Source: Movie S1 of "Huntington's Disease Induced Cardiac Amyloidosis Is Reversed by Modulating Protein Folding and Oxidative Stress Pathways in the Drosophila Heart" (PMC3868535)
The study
The authors use the Gal4 driver Hand to express Huntingtin fragments carrying glutamine repeats of different lengths (tagged with eGFP) in the hearts of adult Drosophila, and examine heart function and structure. Repeats above about 40 cause Huntington's disease in people; 25 is in the non-disease range.

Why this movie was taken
It compares heart beating across repeat lengths. Hearts of 3-week-old flies were exposed in semi-intact preparations and filmed with a high-speed camera at 120-150 frames per second. Three panels are stacked, one heart each: Hand>PolyQ-25 (control, top), Hand>PolyQ-46 (middle), Hand>PolyQ-72 (bottom). Images are greyscale, with no colour marker; the GFP tag is not displayed. In some frames, labels above the panels mark the conical chamber (CC, left) and the 3rd abdominal segment (right). Each panel has a 100 µm scale bar. The movie is stated to be 20 s long; no clock is printed, and it is unclear whether playback is in real time.

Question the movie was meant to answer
Do heart size, wall movement and beating rhythm differ among the three repeat lengths, and if so how?

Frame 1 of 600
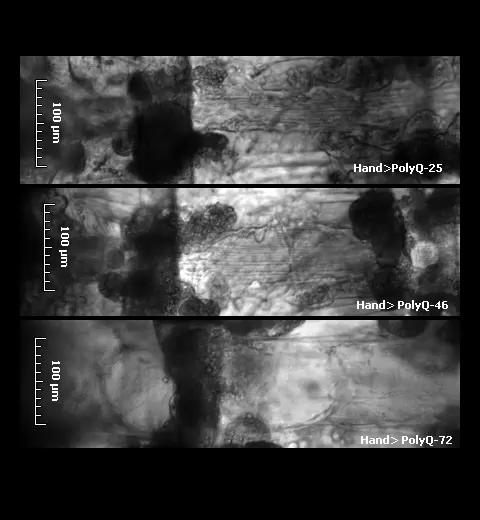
The adult fly heart is a dorsal tube of thin muscle cells facing each other in pairs around a lumen, widest at the anterior conical chamber and narrowing through the abdominal segments. Hemolymph enters through valved ostia, and circular myofibrils squeeze the tube to propel it. In other preparations fully denervated fly hearts keep beating rhythmically (PMC4728315), driven by pacemaker activity in the muscle itself. Hand-Gal4 is active in cardiomyocytes and the flanking pericardial cells, so the Huntingtin fragments are made there; the test is whether longer repeats, which tend to misfold and aggregate, impair contraction, relaxation or rhythm.

One frame cannot show beating or its phase. Against the scale bars, the walls toward segment 3 lie roughly 50 µm apart in PolyQ-25, about 75 µm in PolyQ-46, whose lower edge is faint, and perhaps 95-100 µm in PolyQ-72. The longer-repeat hearts may be dilated, but the control could simply be caught contracted. Fine lengthwise fibres, probably the ventral longitudinal muscle layer, cross the PolyQ-25 and PolyQ-46 tubes but are scarcely resolved in PolyQ-72, through fibre loss or merely focus. Dark tissue, probably pigmented cuticle and fat, hides part of each tube, and rounded granular cells beside them are probably pericardial cells or fat.

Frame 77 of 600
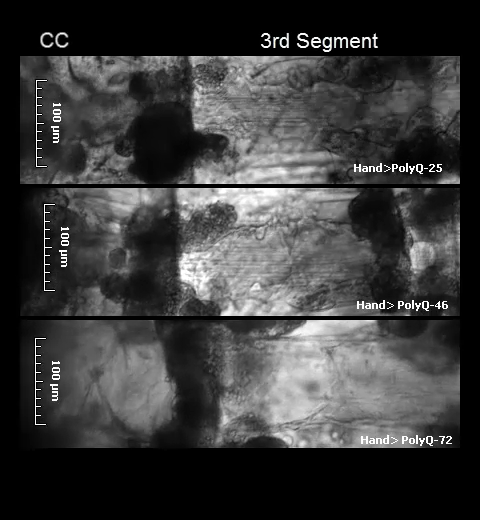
The control heart works as a regular pump with full contraction and full refilling. PolyQ-25 was caught entering systole in the first frame, so part of the width difference there was beat phase. Its segment 3 narrows from about 65-70 to 36-40 µm five times, 17-18 frames apart, with tissue at the chamber moving almost together with it. PolyQ-46 relaxes somewhat wider, to roughly 75-85 µm, and squeezes strongly, to about 45-50 µm, but only twice, 28 frames apart. Its chamber tissue moves two to three frames before segment 3, as expected if a wave starts at the chamber and crosses the tube.

PolyQ-72 is excitable in both regions, but they do not beat together. Its chamber is contracted at the start and gathers three more times. Segment 3 contracts about nine frames after the first of these, not at all after the second, and within two frames of the third, then twitches again with no chamber beat. At its best it narrows from about 100 to 70 µm, so the muscle generates force but starts and finishes wider than the others. When the chamber contracts alone, the segment 3 walls bulge slightly outward, probably stretched by displaced hemolymph. Erratic conduction or two separate pacemakers could explain this.

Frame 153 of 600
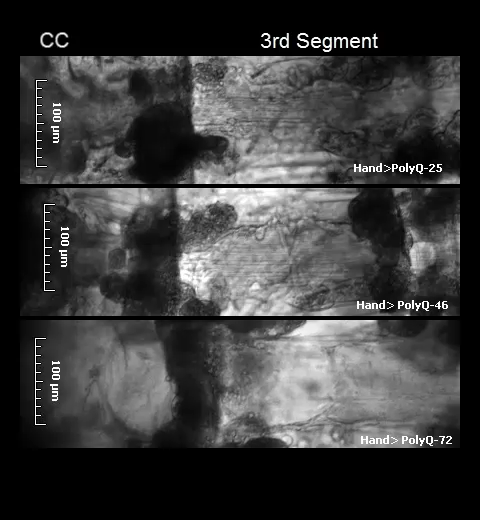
The PolyQ-72 segment 3 breaks into a fast run of its own contractions. It squeezes five times, about 11-12 frames apart, while the chamber beats at only half that rate, once every 23-24 frames. The longer squeezes reach perhaps 70-75 µm and some are split into two small steps. The run then stops, and the next chamber beat brings no squeeze at all. A region that fires twice as often as its neighbour cannot be driven by it beat for beat, so an extra pacemaker in or near segment 3 is the likelier reading, with poor coupling between the regions.

PolyQ-46 also changes pace, but as a whole tube. It contracts five times, three of them only about 10 frames apart, and reopens only partly between those three, before slowing again. Chamber tissue leads segment 3 each time, and each squeeze reaches about 45-50 µm, so force and conduction order hold while the rhythm does not.

The control contracts four times, 17-19 frames apart, to about 36-40 µm, and refills fully each time. Its chamber and segment 3 move within about a frame of each other, which gives the normal degree of coordination against which the other two hearts can be judged.

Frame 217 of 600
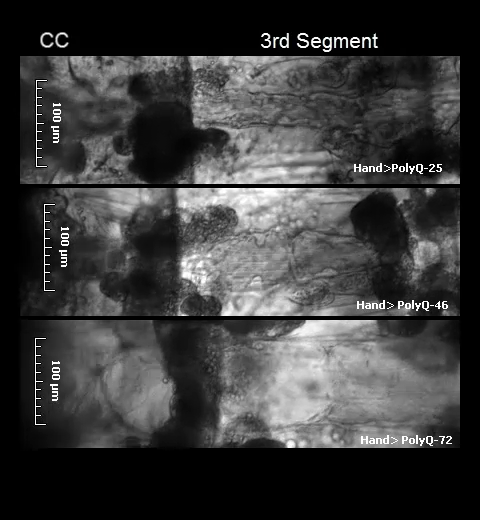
The control and PolyQ-46 hearts spend more of the cycle filling than squeezing, but only the control does so on a fixed schedule. The PolyQ-25 walls close to about 36-40 µm three times at 18-frame intervals and are closing again now. PolyQ-46 squeezes twice, 13 frames apart, then rests for about 32 frames before contracting again; it is just past the peak now, with segment 3 starting to reopen. Each contraction is brief, so neither heart is held in prolonged systole. A crosswise line sharpens as the PolyQ-46 tube narrows, perhaps a cell border or an ostial valve.

In PolyQ-72 the chamber contracts early without an answering squeeze. About 21 frames later segment 3 contracts strongly by itself, to perhaps 70 µm, with the chamber open. The chamber then stays silent until the last two frames, when it pulls quickly into a smaller, rounder outline, 48 frames after its previous beat. Segment 3 is wide at this moment. Both regions can therefore generate force, and neither reliably drives the other. Local pacemaking in segment 3 fits better than slow conduction for a beat that comes so late.

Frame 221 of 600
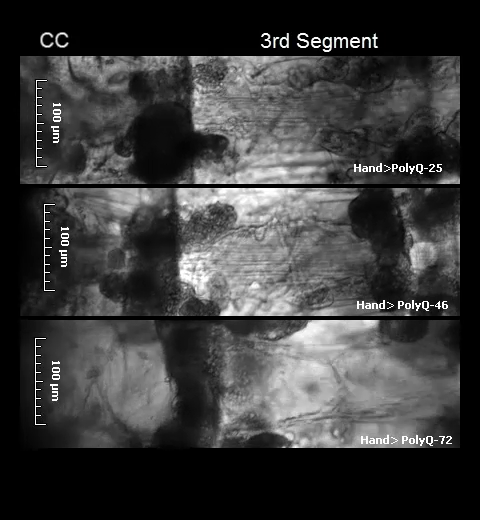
The PolyQ-72 heart now contracts its chamber and then its segment 3. The segment 3 walls begin to draw in about three frames into the interval, gather folds around a crosswise line and narrow from about 100 to perhaps 70-75 µm, still wider than the contracted control. The conical chamber, small and gathered at the start, reopens as segment 3 shortens. The lag of about four frames is consistent with a delayed wave passing from chamber to segment 3, although separate local beats could look the same, since segment 3 has already fired without the chamber. These cardiomyocytes are excitable and generate force, which argues against complete myofibril failure.

The other two hearts relax. PolyQ-46 is already opening in the first step and is mostly wide within two frames; the control stays closed slightly longer, then opens almost as abruptly. Rapid relaxation, probably from calcium removal and elastic recoil, thus looks preserved with 46 repeats in this beat. Lengthwise fibres become clearer as both tubes refill.

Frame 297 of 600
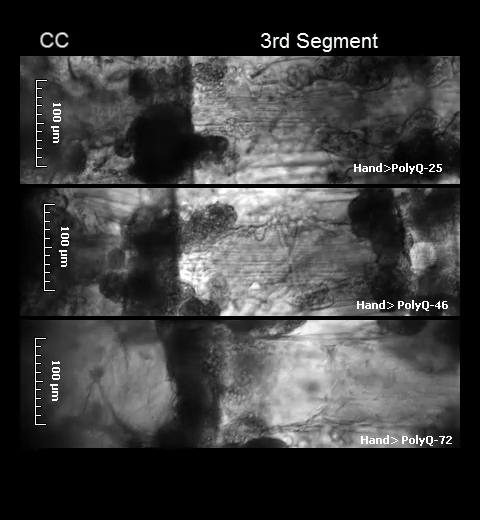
The PolyQ-72 heart links its two regions in one beat out of three. Its chamber contracts three times, 17-24 frames apart. Around the second, segment 3 starts to narrow within about a frame of the chamber and stays drawn in, to perhaps 70 µm, for some seven frames, longer than the control's four; it then reopens quickly, so relaxation itself is not grossly slowed. After the first and third, segment 3 does not squeeze and its walls are pushed outward by about 5 µm while the chamber is small. The delay was about four frames in the previous beat and one here, which is hard to explain by a single slow wave. Conduction that often fails, or two rhythms that sometimes coincide, would fit.

The control contracts four times, 17-18 frames apart, to about 36-40 µm. PolyQ-46 contracts five times, with intervals that wander from 20 frames down to about 9, so it is now running faster than the control after having been slower. Its chamber tissue leads segment 3 in each beat and the squeeze stays strong, which again separates rhythm from force in this heart. All three hearts end relaxed.

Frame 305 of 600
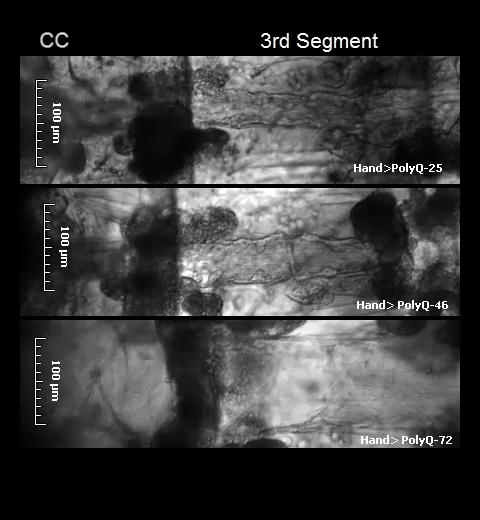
The PolyQ-72 heart fires its conical chamber without a matching squeeze in segment 3. The chamber gathers inward within two frames early in the interval and largely reopens a frame or two later. Segment 3 stays about 100 µm wide, and its walls are pushed outward a few micrometres while the chamber is small, as if hemolymph from the chamber were stretching slack muscle. In the beat near frame 221, segment 3 narrowed as the chamber reopened; here it has not narrowed by the time the chamber is open. That favours intermittent conduction block or independent pacemakers over a uniformly delayed wave, although a very late contraction remains possible.

The PolyQ-46 heart contracts in sequence. Tissue at its chamber moves as segment 3 starts to narrow, then segment 3 tightens to about 50 µm, sharpening the crosswise line. The chamber tissue now begins to return while segment 3 is still shortened, consistent with a wave leaving the chamber first. The control closes abruptly late in the interval to about 36-40 µm, so both these hearts still couple excitation to strong shortening.

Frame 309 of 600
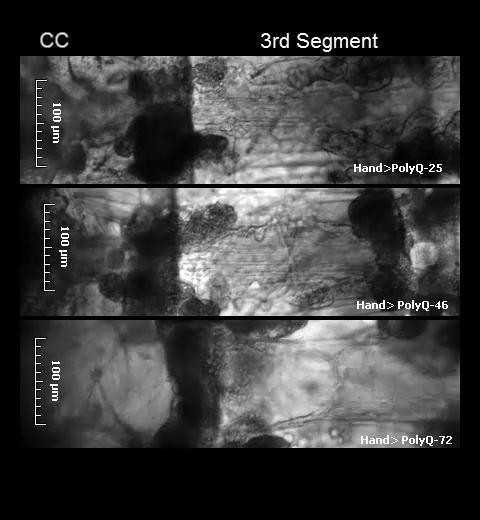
The PolyQ-72 heart now starts a contraction in segment 3 with its conical chamber still open. Its lower wall moves inward and a crosswise fold reappears at the end of the interval, narrowing the tube there to perhaps 75-80 µm. The impulse from the last chamber beat could be arriving about ten frames late, but the lag was about four frames near frame 221 and only one near frame 256, and segment 3 has also fired with no recent chamber beat. A local pacemaker therefore explains this contraction at least as well as slow conduction through damaged or poorly coupled cardiomyocytes.

The other two hearts relax. In PolyQ-46, the part of segment 3 nearer the chamber widens first, with the stretch beyond the crosswise line still narrow, and that stretch opens one step later. Relaxation therefore follows the direction suggested for contraction, probably because the first cells activated are the first to clear calcium. As the tube refills, that line changes from a taut bar to oblique strands meeting near the midline, perhaps valve flaps. The control also reopens within about two steps.

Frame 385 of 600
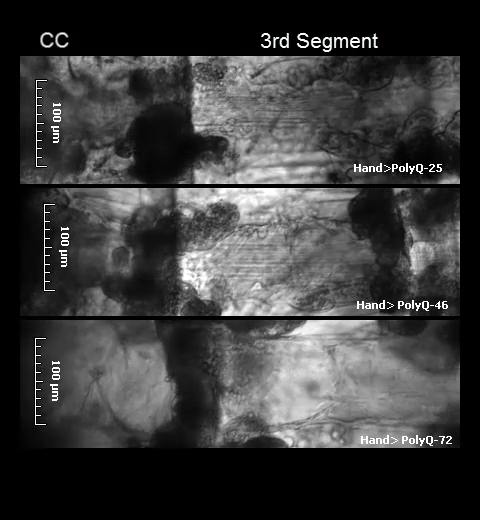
The PolyQ-46 heart falls into a long arrest. It squeezes twice, about 11 frames apart, then refills and does not contract again for the rest of the interval, over 50 frames. Its chamber tissue and a neighbouring granular cell drift slowly to new positions during this time, probably as the slack tube goes on filling. With every frame accounted for, this is a true failure to fire, so the pacemaker or its drive has paused while the muscle remains relaxed.

The PolyQ-72 heart shows the opposite in its two halves. Segment 3 contracts four times in close succession, 7-16 frames apart, while the chamber stays silent for more than 50 frames. The chamber then beats alone, with no squeeze in segment 3, and about 20 frames later both contract almost together, segment 3 staying narrow at about 70 µm for some seven frames before reopening. Segment 3 can thus pace itself with no chamber beat to conduct, which favours separate pacemakers with unreliable coupling over slow conduction alone.

The control closes fully four times, 17-18 frames apart, and refills each time, so its rhythm has not changed while both longer-repeat hearts have lost theirs.

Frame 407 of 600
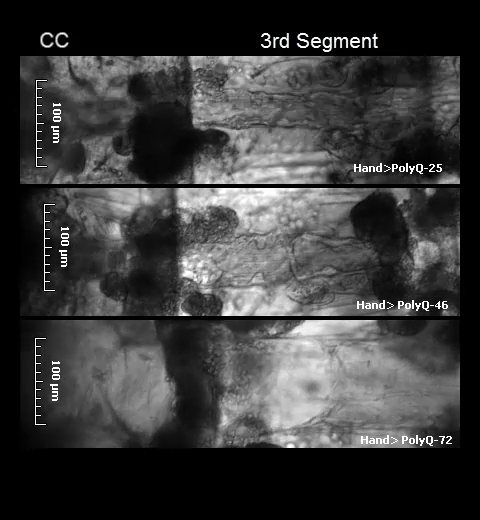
The PolyQ-46 heart ends its long arrest with a strong beat. Segment 3 stays wide through most of the interval; then chamber tissue shifts as the crosswise line sharpens, and the tube narrows to about 50 µm while the chamber tissue starts back. The gap since its last squeeze is about 78 frames, roughly 2.6 s if playback is real time, against 9-32 frames between its earlier beats. Force and conduction order are intact once it fires, so the fault lies in starting the beat, probably in pacemaker firing, and not in the contractile machinery.

The control beats twice in that time, early and now, about 17 frames apart, each time to about 36-40 µm.

The PolyQ-72 chamber gathers early, reopens, and is drawn in again now. Segment 3 does not squeeze after the first gathering, and at the present chamber beat its walls are pushed slightly outward, the sign of a relaxed segment being filled or stretched. Conduction block between the regions is the simplest reading of that unanswered beat.

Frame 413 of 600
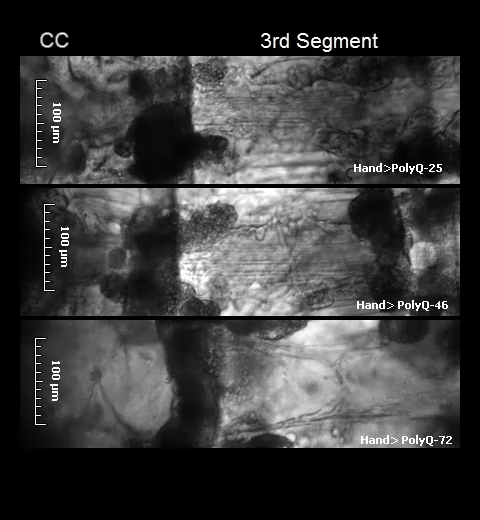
The PolyQ-72 heart passes through another chamber-then-segment beat. Its conical chamber tightens into a smaller, rounder outline over the first two frames and is reopening when the lower wall of segment 3 begins to gather. Segment 3 then narrows from about 100 to perhaps 70 µm around the crosswise fold and is still held there now. The lag of two to three frames resembles the beat near frame 221, so an impulse may sometimes pass from chamber to segment 3. Because the previous chamber beat went unanswered and segment 3 has also fired alone, such conduction would have to be intermittent, and a chance coincidence of two rhythms is not excluded.

The other hearts relax. PolyQ-46 again opens first near the chamber, with the stretch beyond the crosswise line following, and is wide within about three frames, so orderly relaxation survives its long pause. The control stays closed about two frames longer, then reopens within two. Brief systole and quick refilling therefore look similar in both.

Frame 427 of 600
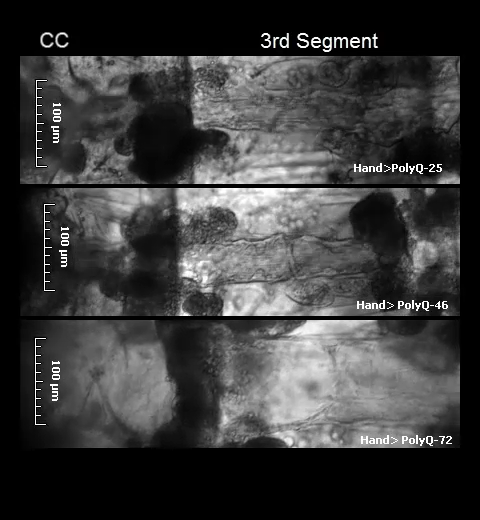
The control and PolyQ-46 hearts each complete a full filling period and fire again. The control closes segment 3 about 18 frames after its last beat, matching its previous intervals, so its pacemaker is regular. PolyQ-46 tightens to about 45-50 µm roughly 21 frames after its last squeeze, close to the control's cycle. Coming straight after a gap of nearly 80 frames, this normal interval shows that the pacemaker can recover its usual pace at once, so its fault is unsteadiness and not simply a slow rate. Its granular chamber tissue is displaced while segment 3 is only starting to narrow, again consistent with a wave arriving from the chamber.

PolyQ-72 segment 3 stays shortened for the first few frames and has reopened by about five, so relaxation is not grossly slow. Both of its regions then rest, with smooth, wide walls and an open chamber, and neither fires again in this interval. Its quiet spells, like its runs of twitches, come without a fixed cycle.

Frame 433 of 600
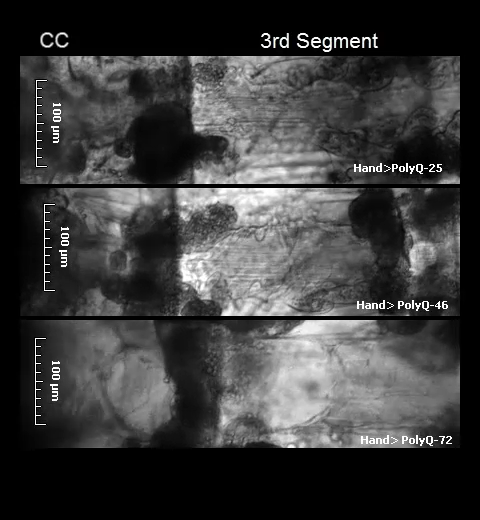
The control and PolyQ-46 hearts leave systole almost together and enter filling, while the PolyQ-72 heart starts a new chamber beat. The control reopens within a few frames. PolyQ-46 again widens first near the chamber, with the stretch beyond the crosswise line still narrow, then fills along most of its length within about three frames, its lengthwise fibres clear. This repeated order supports cardiomyocytes relaxing in the sequence in which they were activated, with little sign of slowed relaxation at 46 repeats.

In PolyQ-72, the conical chamber stays open until the last two frames, then pulls quickly into a smaller, rounder outline. That is about 25 frames after its previous chamber contraction began, longer than the control's 18, though its own intervals have ranged from 17 to more than 50. Segment 3 is wide and its walls move slightly outward as the chamber closes, so at this moment it is being stretched and not contracting. Earlier lags of up to four frames mean it is still too early to call block.

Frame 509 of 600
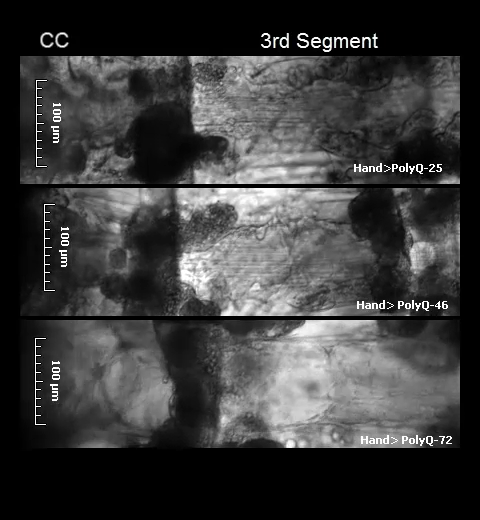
The PolyQ-46 heart keeps beating strongly on an unsteady schedule. It contracts early, about 11 frames after its last squeeze, then rests for about 38 frames, fires twice 14 frames apart, and stays filled to the end. Chamber tissue moves first each time and segment 3 reaches about 45-50 µm, so short and long cycles alike end in a full contraction. Irregular pacemaker firing with preserved force fits.

The control contracts four times, 17-18 frames apart, with full refilling and its two regions moving nearly together.

In PolyQ-72 the two regions alternate. The chamber relaxes from its last beat and contracts twice more, 34 and 41 frames apart, the second time just before the interval ends. Segment 3 contracts twice between these beats, to perhaps 70 µm, each time about 20 frames after a chamber contraction and with the chamber open. That lag is several times the longest delay seen when the regions seemed linked, so these are more likely local beats in segment 3 than conducted ones. The chamber is only now reopening, with segment 3 about 100 µm wide.

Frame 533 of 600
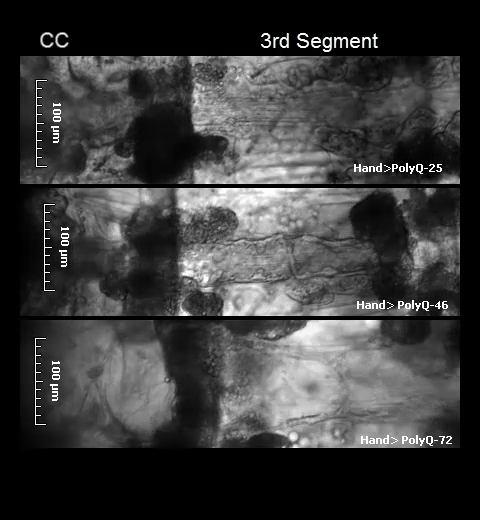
The PolyQ-46 heart ends its rest with a full-strength beat. Through most of this stretch segment 3 stays wide and the granular chamber cell holds still; that cell then shifts while the segment is still open, and about two frames later the tube tightens to about 50 µm. The squeeze comes about 43 frames after the last, more than twice the control's cycle. Delayed firing, rather than weak shortening, fits best.

The control closes twice, about 12 frames apart, its first departure from a cycle of 17-19 frames, and its chamber tissue is now settling back after the second squeeze. One early beat in an otherwise steady rhythm is a small irregularity beside those of the longer-repeat hearts.

The PolyQ-72 chamber reopens at once, and segment 3 stays wide. About 22 frames after the chamber beat began, segment 3 contracts to perhaps 70 µm with the chamber open and no chamber beat in between. That repeats the late, solitary contractions of the previous interval and favours a local pacemaker in segment 3.

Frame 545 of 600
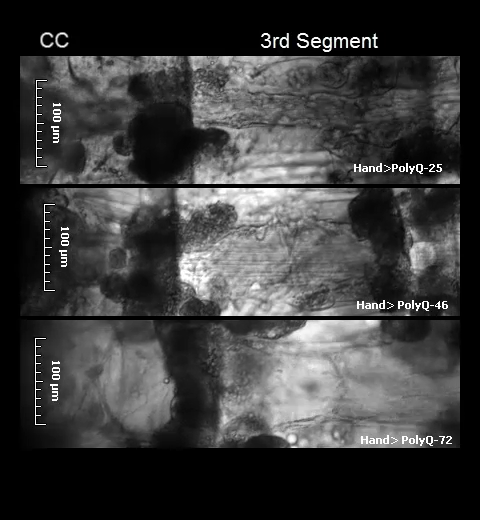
The PolyQ-46 heart refills quickly after its delayed beat, while the control completes a rest and contracts. PolyQ-46 is already opening in the first step, with the granular chamber cell back in place, and is wide by about four frames. It then holds still with its lengthwise fibres clear, so the long pause and strong squeeze did not visibly slow relaxation.

The control stays filled for at least eight frames, then its chamber tissue shifts as segment 3 begins to narrow, reaching about 36-40 µm now, about 18 frames after its last squeeze. Its early beat therefore did not disturb the following cycle. The two regions move within one step of each other, too close to show which led by eye.

The PolyQ-72 segment 3 follows its full contraction with two small twitches, about five to six frames apart, each drawing the walls in only part way and for two to three frames. The chamber does not beat; its folds are only tugged slightly as segment 3 moves. Such rapid, partial contractions suggest that segment 3 is re-exciting itself before its cells have recovered, although a fast local pacemaker would look the same.

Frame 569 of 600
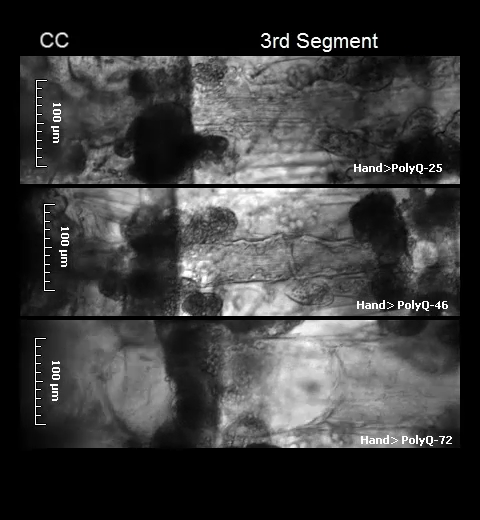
The PolyQ-46 heart takes another long rest and then fires at full strength. Segment 3 stays wide and the granular chamber cell holds still until the last frames, when that cell shifts and the tube narrows to about 50 µm. This squeeze comes roughly 36 frames after the last, following one of 43 and others as short as 9, so unstable pacemaker firing with preserved force is well supported in this heart. The control reopens, rests, closes again about 18 frames after its last squeeze and refills.

The PolyQ-72 chamber gathers early, reopens, and is small and round again now, about 17 frames later, one of its shortest cycles. Segment 3 stays near 95-100 µm and makes no squeeze after the first beat. Its lower wall is smooth and its crosswise line bowed when the chamber is gathered, and the walls move outward by a few micrometres, probably passive stretch by displaced hemolymph. Segment 3 has fallen silent just after its own run of twitches, so the chamber's impulse either fails to reach it or finds its cells unable to respond.

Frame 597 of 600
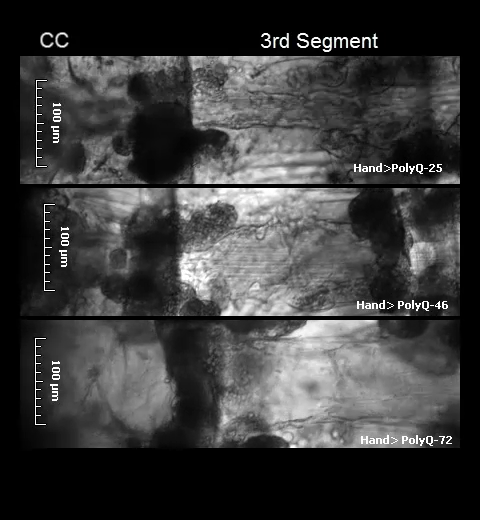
The PolyQ-46 heart follows its long rest with an early beat. Its segment 3 refills partly, the granular chamber cell shifts again, and the tube narrows once more to about 50 µm, only 11 frames after the last squeeze; it is wide within a few frames and stays so. A cycle of about 36 frames followed by one near 11 shows unstable firing with intact force and relaxation. The control closes early in this stretch and again now, 17-18 frames apart, on its usual cycle.

In PolyQ-72, the chamber reopens and segment 3 contracts about seven frames after the chamber beat began, narrowing to perhaps 70 µm. It then breaks into a fast run of small twitches, four to five frames apart, roughly 0.15 s if playback is real time, each drawing the walls in only to about 80-85 µm. The chamber beats once in the middle of this run without changing its pace. Contractions this quick and this weak resemble a local flutter, in which cells fire again before they have relaxed or refilled. Re-entry through poorly coupled cardiomyocytes and a rapid local pacemaker are both possible, and either would move little hemolymph.

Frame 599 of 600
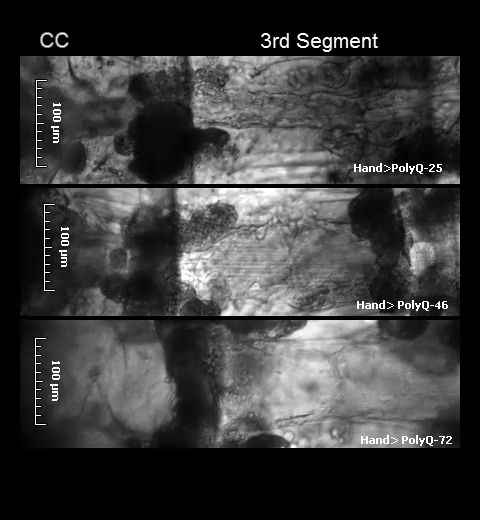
The PolyQ-72 heart continues its fast, weak twitching in segment 3. The walls ease apart and the crosswise fold slackens for one frame, then the lower wall gathers again, four to five frames after the previous twitch and with the chamber open throughout. The walls remain roughly 80-90 µm apart, so this is not a full squeeze but another partial one, probably because too few cardiomyocytes shorten together or they have too little time to refill.

The control holds both its chamber and segment 3 closed, to about 36-40 µm, at the peak of a coordinated beat. PolyQ-46 does not visibly change and stays filled, its lengthwise fibres clear.

Over the whole movie, the control beats strongly on a steady cycle, the PolyQ-46 heart contracts strongly but with erratic timing, and the PolyQ-72 heart is wide, shortens less, and lets its chamber and segment 3 follow different rhythms. Misfolded Huntingtin could disturb pacemaking, coupling or myofibrils, but these images show neither aggregates nor molecular damage.

